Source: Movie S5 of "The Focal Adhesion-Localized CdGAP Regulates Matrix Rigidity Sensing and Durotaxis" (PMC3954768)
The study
The authors plate human U2OS osteosarcoma cells on fibronectin-coated PDMS gels of two stiffnesses, soft (about 1 kPa) and hard (about 1 MPa), with or without siRNA against cdGAP, a GTPase activating protein for Rac1 and Cdc42 found at focal adhesions. They compare cell shape, migration, membrane movement and focal adhesions.

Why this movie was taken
It is the control siRNA, soft PDMS condition of a four-movie set (control or cdGAP siRNA, soft or hard) used to follow focal adhesions over time. Cells stably express vinculin-YFP, a focal adhesion marker, shown in greyscale in a single panel; expression level varies between cells. Cells were re-plated overnight on PDMS-coated glass-bottom dishes and imaged live at 37°C on a confocal microscope with a 63× oil objective. One frame every 2 min, 46 frames (about 90 min if all frames were kept). No clock or scale bar is visible in the first and last frames.

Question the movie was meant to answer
How do vinculin-YFP-marked focal adhesions behave over time in control cells on a soft substrate, and how long do individual adhesions last?

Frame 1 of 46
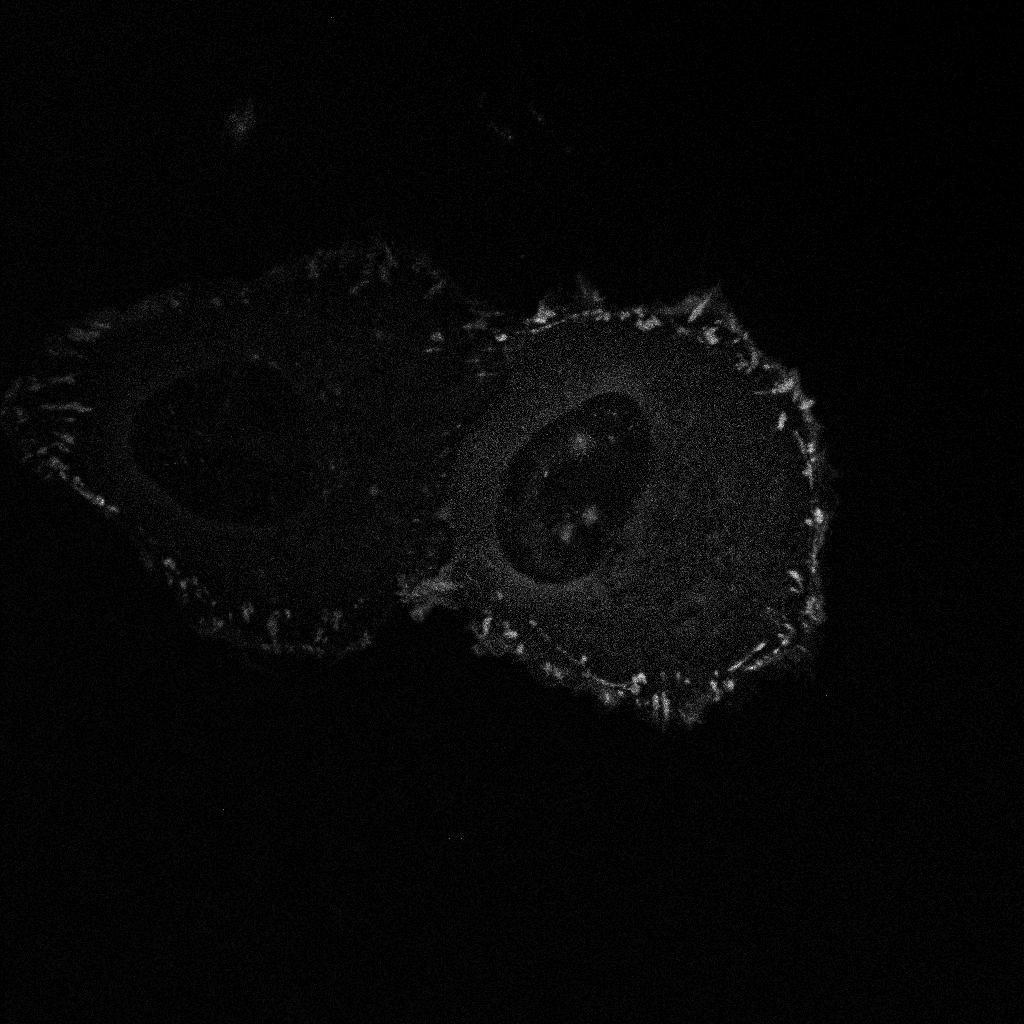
These two U2OS cells grip fibronectin through integrins, which talin and vinculin couple to actin inside the cell. In other work, myosin pulling on talin exposes vinculin-binding sites, so vinculin recruitment strengthens a loaded adhesion. New adhesions form under protruding membrane, then either disassemble within minutes or mature and elongate along actin bundles. A gel of about 1 kPa yields under traction, which often limits maturation. Rac1 and Cdc42 drive protrusion and new adhesion formation, and cdGAP switches them off; with cdGAP still present, this movie gives the baseline adhesion turnover on soft gel.

At the start, both cells are spread and hold on mainly at their rims, where vinculin-YFP collects in many short patches and streaks, while the area beneath the cell bodies has few. Many streaks point roughly inward, as expected if actomyosin pulls them toward the cell centre; others follow the edge beside thin vinculin-lined arcs, probably peripheral actin bundles. Faint, ragged membrane outside some adhesions suggests small protrusions around much of the brighter cell, with no single dominant front. That cell also has a diffuse cytoplasmic pool, a reserve available for exchange, largely excluded from the nucleus. Its neighbour is dimmer, probably from lower expression, so brightness cannot rank their adhesion strength. Adhesion lifetimes need later frames.

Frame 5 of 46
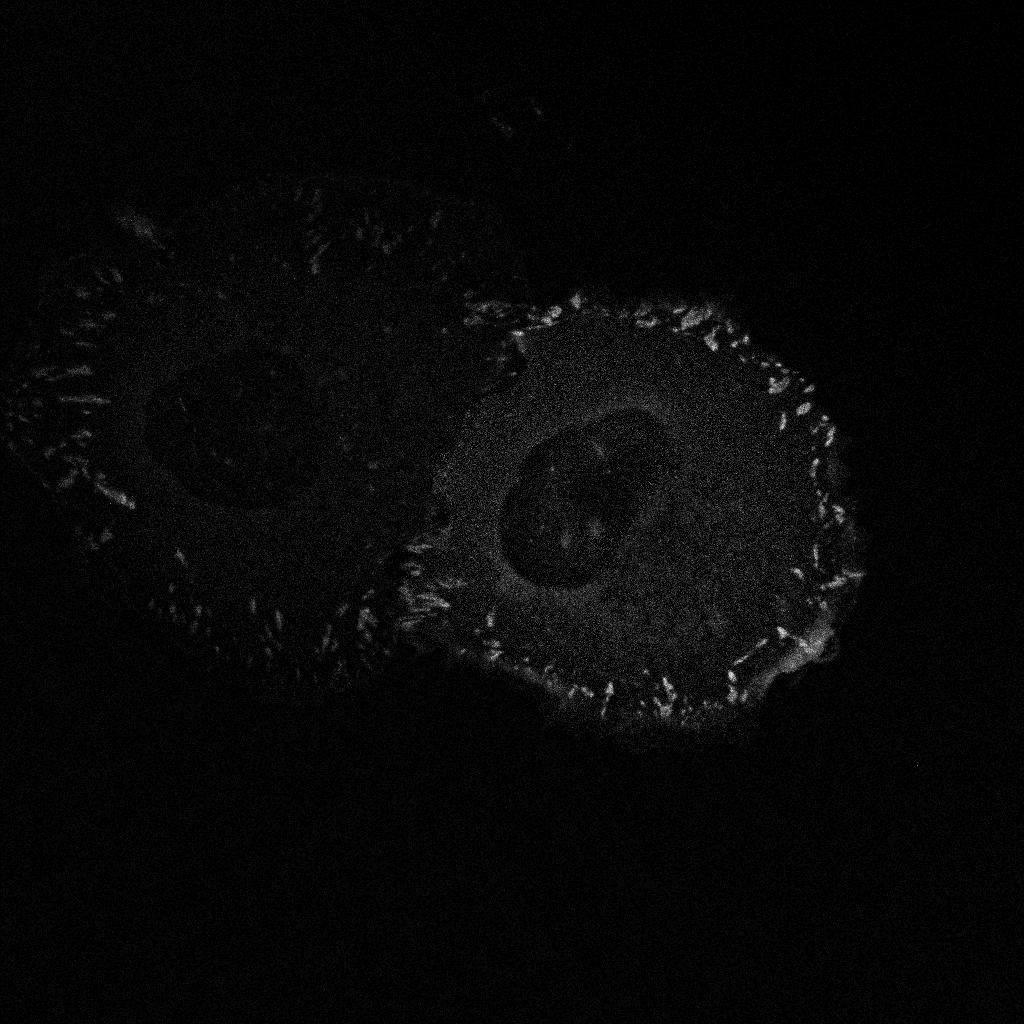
Both cells are pushing membrane outward and building new adhesions beneath it while keeping many older ones, so on this soft gel protrusion and anchorage proceed together. The dimmer cell spreads most, by roughly 20% in area against about 10% for its neighbour: its faint margin advances on the side facing away from its long contact with that neighbour and at its far end, and vinculin streaks now stand in ground that was bare about 8 min ago. Actin polymerization, probably under Rac1, would drive this.

The brighter cell extends more locally, raising a broad vinculin-containing fold at one corner, probably a ruffle. Just behind it, an edge-parallel streak and several neighbouring patches persist throughout, giving lifetimes of at least 8 min. Elsewhere its thin peripheral arcs fade, and vinculin resolves into separate plaques, suggesting bundle remodelling, although a small focus shift could contribute. Near the cell–cell contact, a ragged fold gives way to parallel streaks, consistent with protrusion stabilizing into loaded adhesions.

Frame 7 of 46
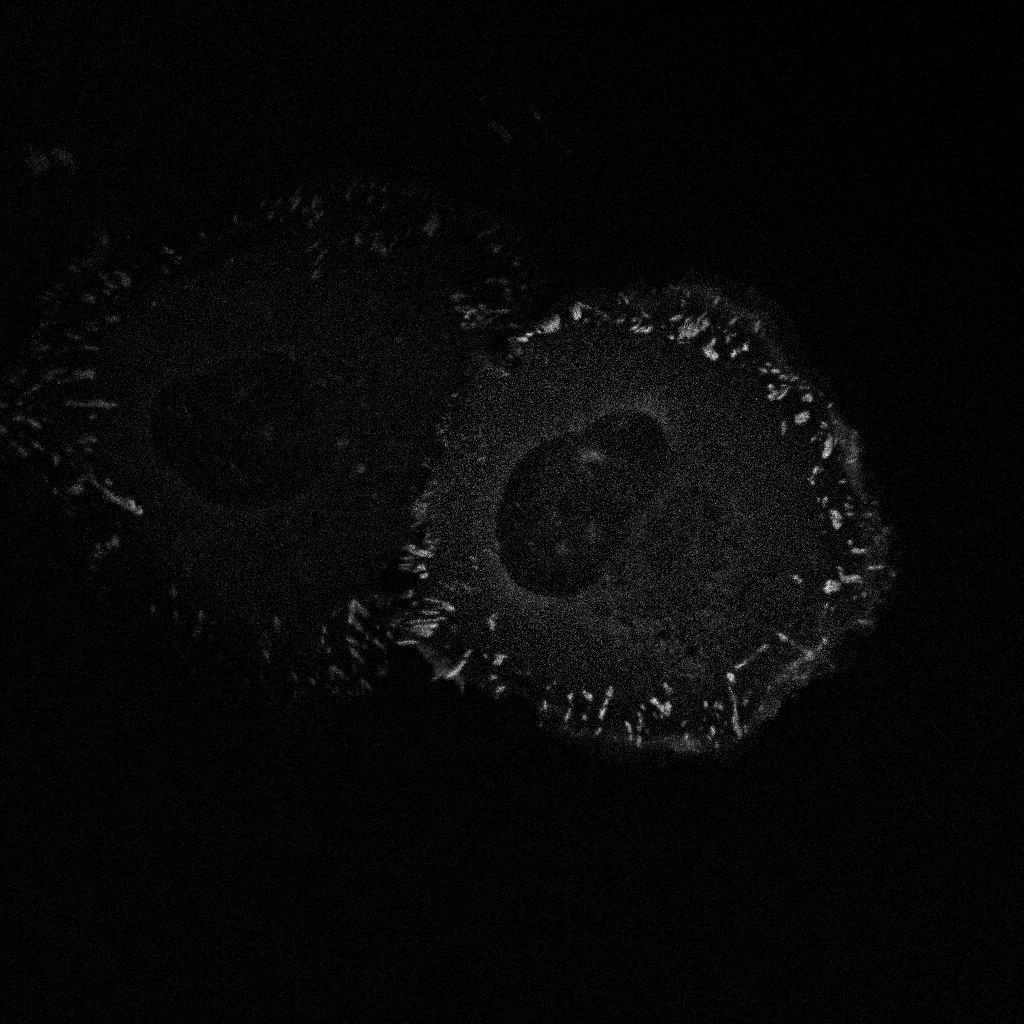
The brighter cell now broadens its protrusion from one corner to most of its free margin, and its older adhesions stay nearly fixed as the edge moves past them. The thick fold noted earlier spreads into a thinner, irregular veil, while a faint apron widens beyond the established plaques along the rest of that side. This fits branched actin assembly pushing membrane forward, with adhesions acting as anchors rather than being carried along.

Vinculin builds up behind the advance. At the former fold, a compact patch gains a long streak pointing toward the edge within about 2 min and keeps it, probably by growing along an actin bundle. A forked streak also forms in membrane newly extended near the cell–cell contact. The edge-parallel streak behind the fold survives, raising its minimum lifetime to about 12 min.

The dimmer cell adds small patches closer to its outer margin, while several on the opposite side fade, suggesting uneven turnover, though focus could contribute to the fading.

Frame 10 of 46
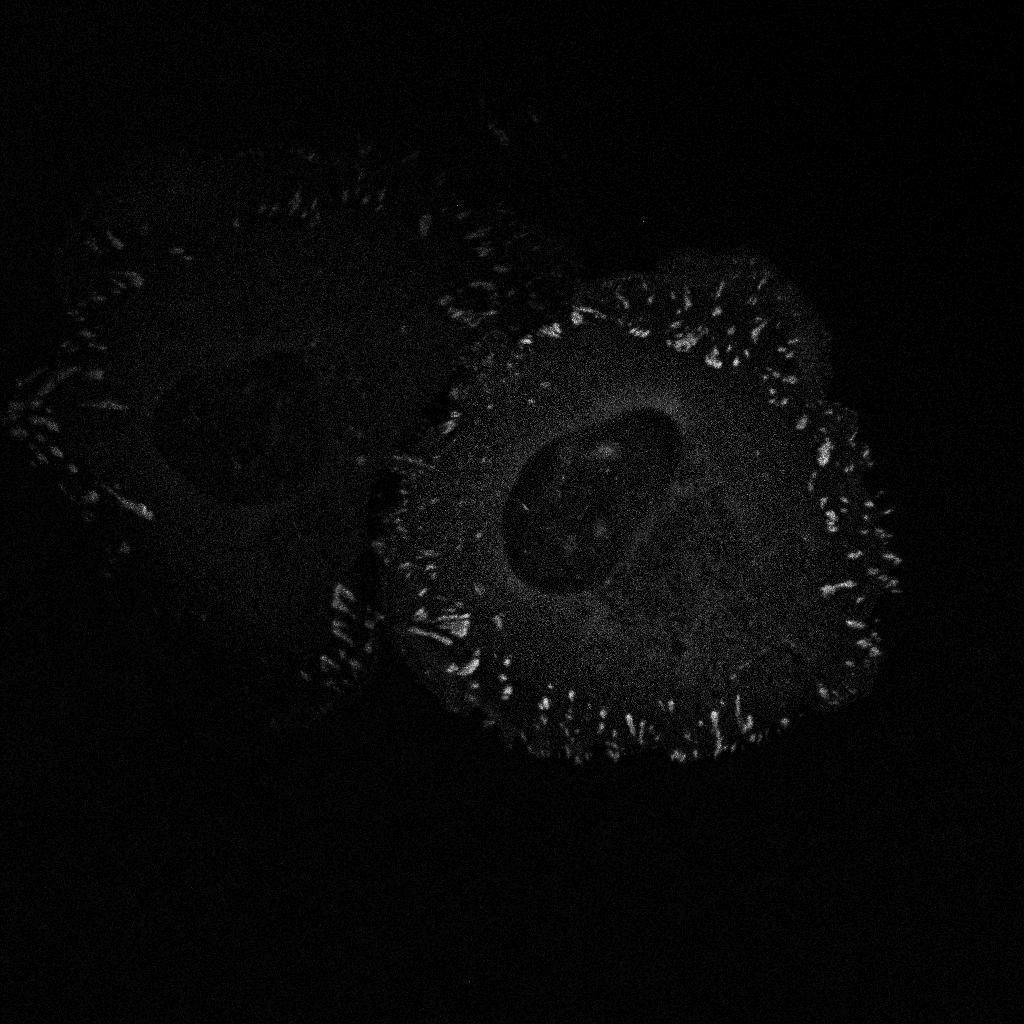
The brighter cell is turning its new protrusions into anchored territory: as the thick, ruffle-like folds flatten, small vinculin patches and short streaks assemble beneath the extended margin. By about 16 min they form a second row outside the older plaques on its free side, and inward-pointing streaks fill the newly spread lobe. Integrin clusters there are probably engaging fibronectin and coming under actomyosin pull. Several large plaques behind them persist, so new sites are added before old ones are lost.

The edge-parallel streak behind the former fold is clear at 14 min, faint at 16 and nearly gone by 18, giving an observed lifetime of at least 14 min. Nearby radial adhesions remain, so focus loss alone is unlikely; its actin bundle may have lost tension. Near the contact, the forked streak becomes a compact plaque.

The dimmer cell spreads a faint lamella on its far side while many adhesions on its opposite margin disappear, strengthening the earlier case for uneven turnover.

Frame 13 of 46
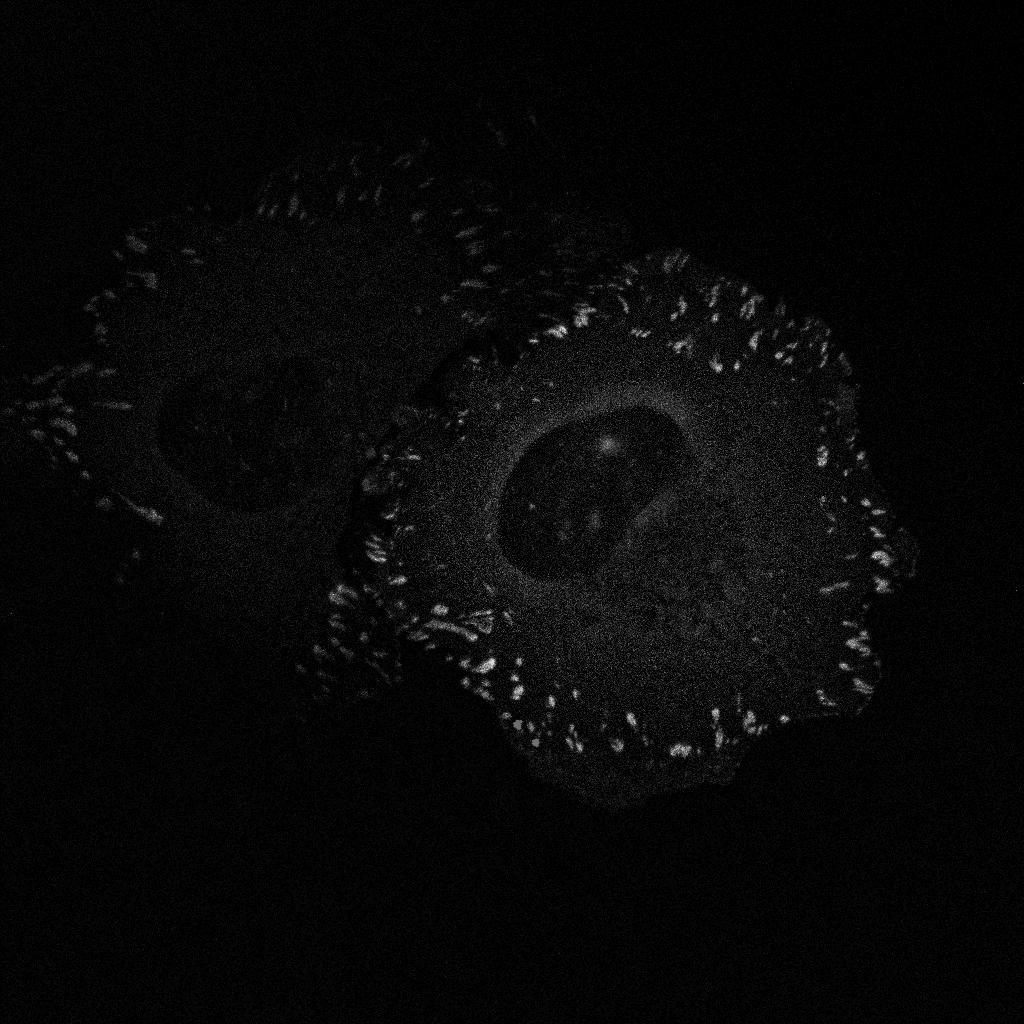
The brighter cell is handing its load from older adhesions to younger ones as its edge alternates between advance and pullback. On the free side away from its neighbour, inner plaques shrink or fade while several outer patches grow brighter, so the second row is now replacing the first. At the ruffling corner, the veil draws back and adhesions lie almost at the edge. Along the adjoining margin near the gap between the cells, a faint apron disappears and the plaques there shift inward; those on the opposite, free flank move less and the other way, also inward, so drift is unlikely. This probably reflects adhesions sliding or growing inward under actomyosin tension, though the soft gel could itself be yielding.

On the underside margin, many fine streaks resolve into fewer compact plaques, then a wide, adhesion-free lamellipodium bursts past them within about 2–4 min. Thus protrusion precedes detectable vinculin recruitment. The dimmer cell adds patches along its advancing far side.

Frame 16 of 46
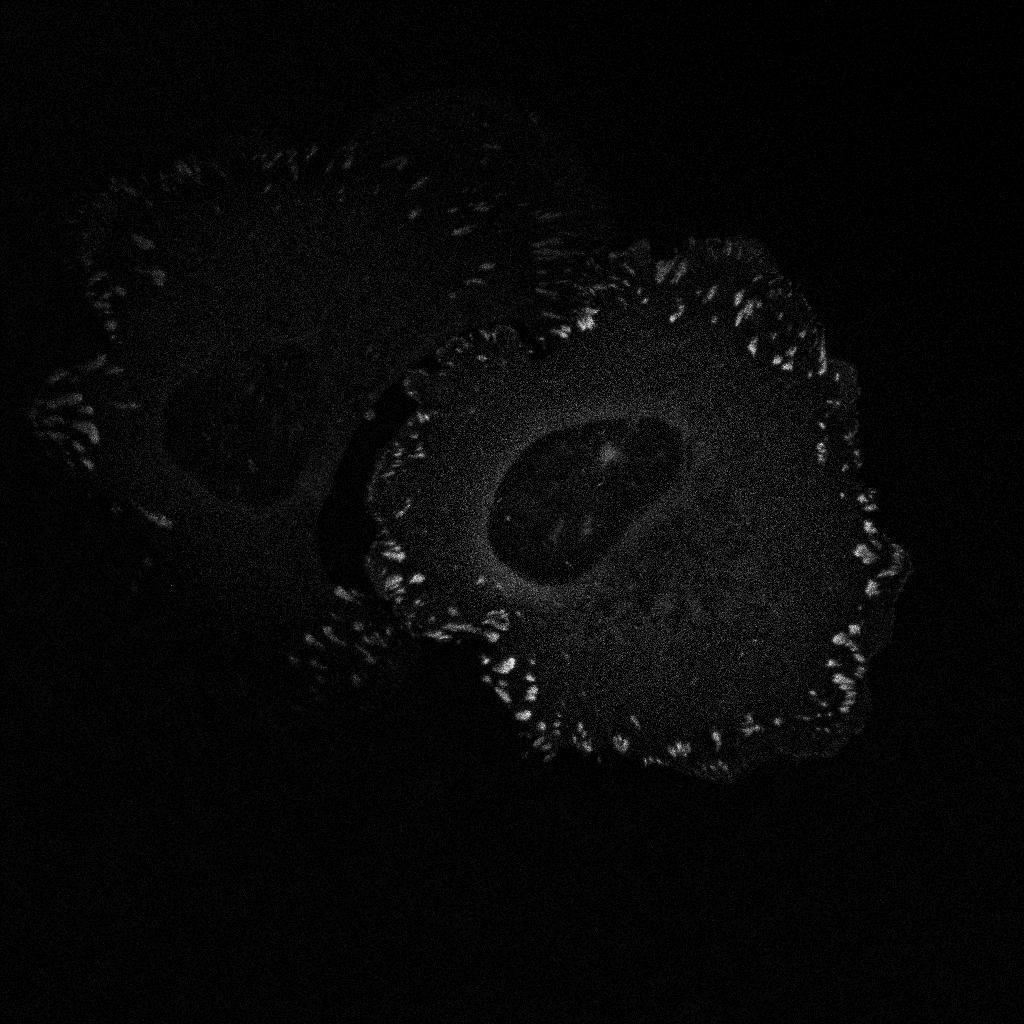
The brighter cell tests new ground with its underside lamellipodium and then gives up most of it. About 2 min after the bare sheet appeared, tiny vinculin patches dot its outer rim. Over the next 4 min the sheet draws back until these patches lie close to the older plaques, several of which hardly move. The nascent contacts evidently did not hold the full extension, probably because actin retrograde flow and myosin pull outpaced their reinforcement, though the yielding gel could contribute. A new thin sheet then extends around the adjacent lower free corner, so protrusion has shifted along the edge.

Toward the upper free side, inner plaques disappear as outer streaks lengthen and brighten under an advancing lamella, continuing the handover. At the upper free corner, patches near the edge give rise between about 24 and 28 min to a long streak, while the plaques of the second row lower on the free flank persist and begin to move inward.

The dimmer cell pulls in its narrow far end, losing the outermost adhesions while the remaining plaques cluster. It also recedes from its neighbour, opening the gap, and advances along its upper margin on a new row of patches, suggesting it is redirecting its spreading.

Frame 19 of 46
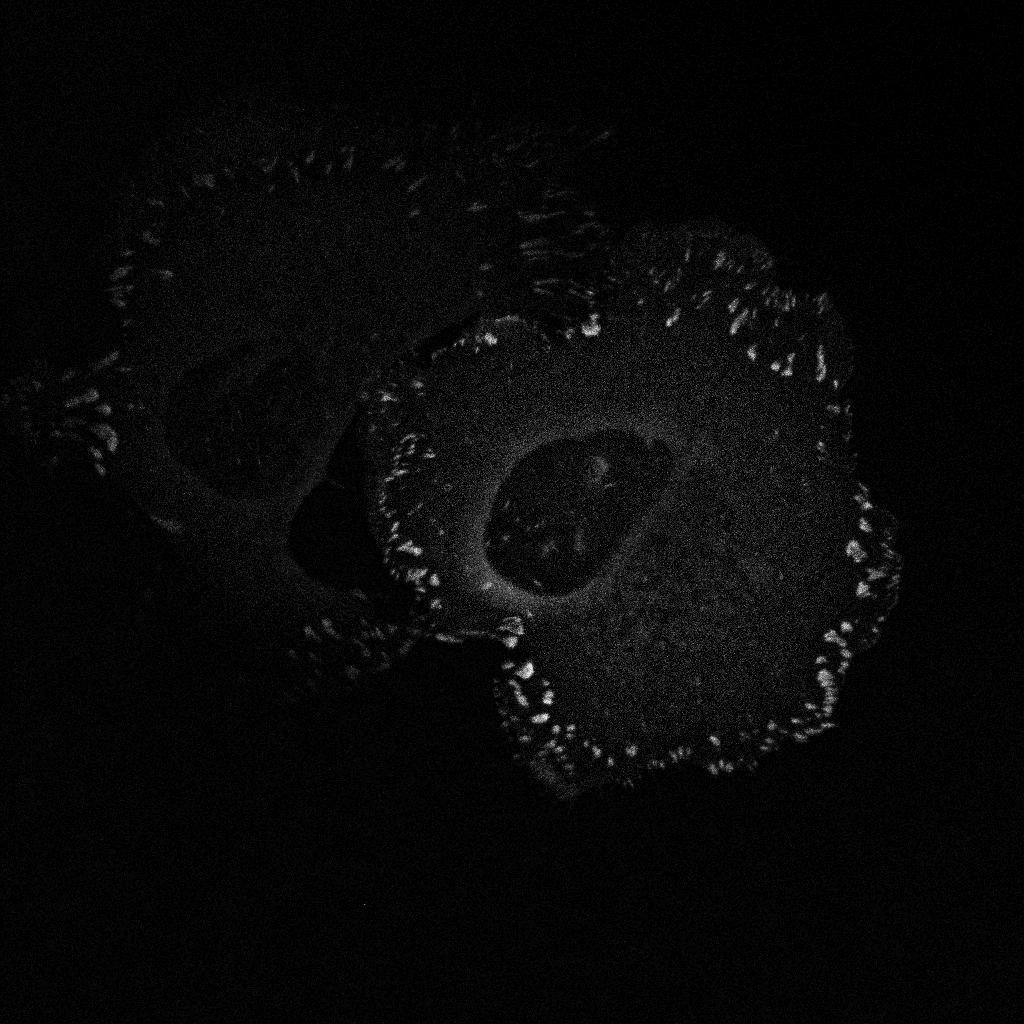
The brighter cell keeps moving its protrusions around the rim while its established plaques give ground inward. The thin sheet at the lower free corner is withdrawn, and over 2–4 min a bare one appears at the opposite lower corner; by 36 min small vinculin patches dot it, again showing protrusion before detectable recruitment. Patches also fill the formerly bare apron on the free flank.

Plaques on the cell's two lower flanks shift toward each other, fastest on the side near the neighbour, and those at the upper free corner also move inward, more slowly. Motion from several sides toward the cell centre rules out simple drift. Actomyosin probably pulls on the whole adhesive rim, but vinculin alone cannot tell adhesion sliding from gel deformation. The long upper-corner streak slides along its own axis without breaking up.

The dimmer cell re-extends its narrow far end, so the earlier pullback was temporary: new patches form beyond plaques that still shift inward. Its adjoining margin recedes. Its upper lamella gains outer adhesions, and parallel streaks beside the contact lengthen, probably maturing along loaded actin bundles.

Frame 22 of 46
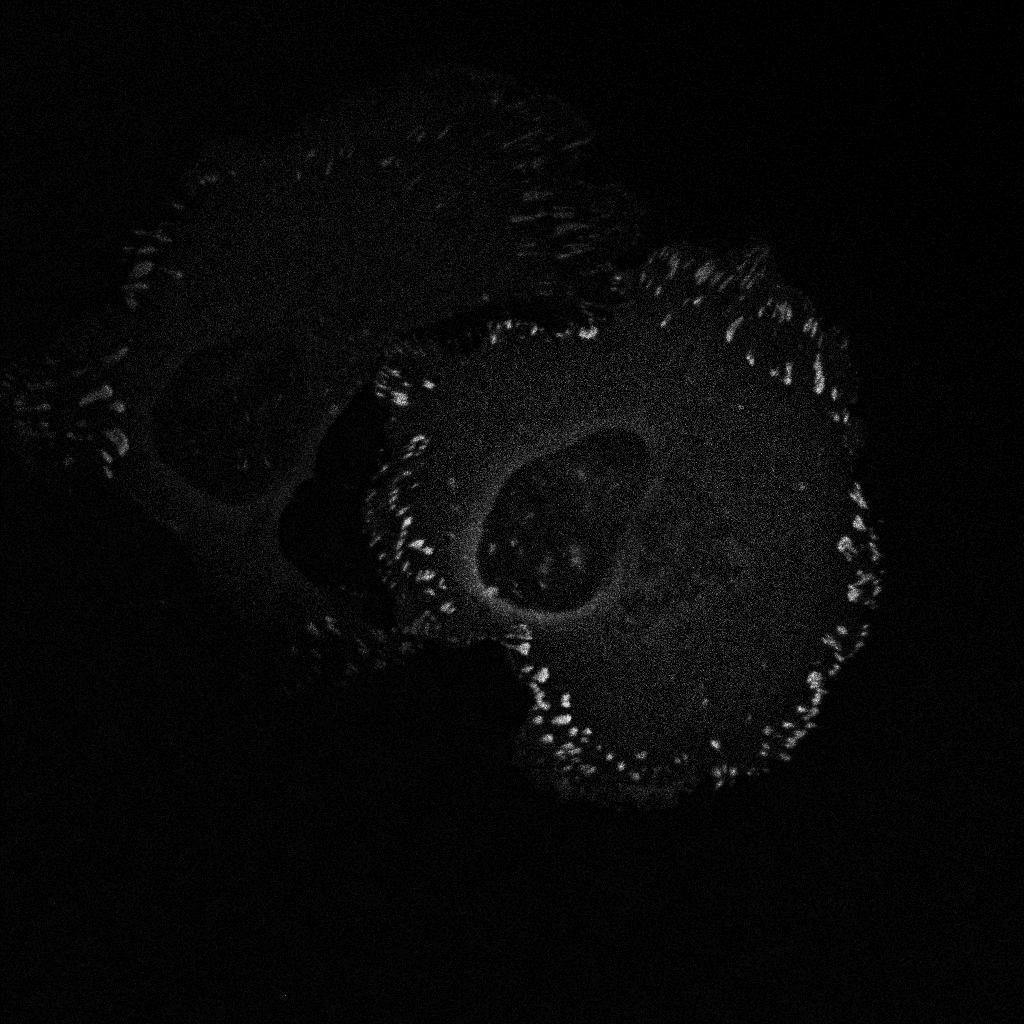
The brighter cell keeps passing protrusion along its lower rim while the adhesions behind it stay under inward pull. A thin, almost bare sheet bulges from the lower corner away from its neighbour, shrinks within about 2 min, and is replaced by one along the opposite part of the lower edge. Plaques on the two lower flanks move closer together again, and those at the upper free corner now slide inward about as fast as the free flank, so the pull is cell-wide rather than confined to the lower body. In other work, artificially induced adhesion sliding ended in disassembly within about 10 min [PMC11217342]; here many sliding plaques survive the whole interval.

The upper lobe loses most of its bare margin, and its vinculin streaks brighten and now end almost at the edge. Probably protrusion stalled there and myosin pull reinforced the contacts already made.

Between the cells the gap widens as the edges part. The brighter cell lines its side with compact plaques. The dimmer cell loses much of its earlier upper row of adhesions as it spreads a lamella farther along, yet its far-end plaques persist and some enlarge, so that end remains an anchor.

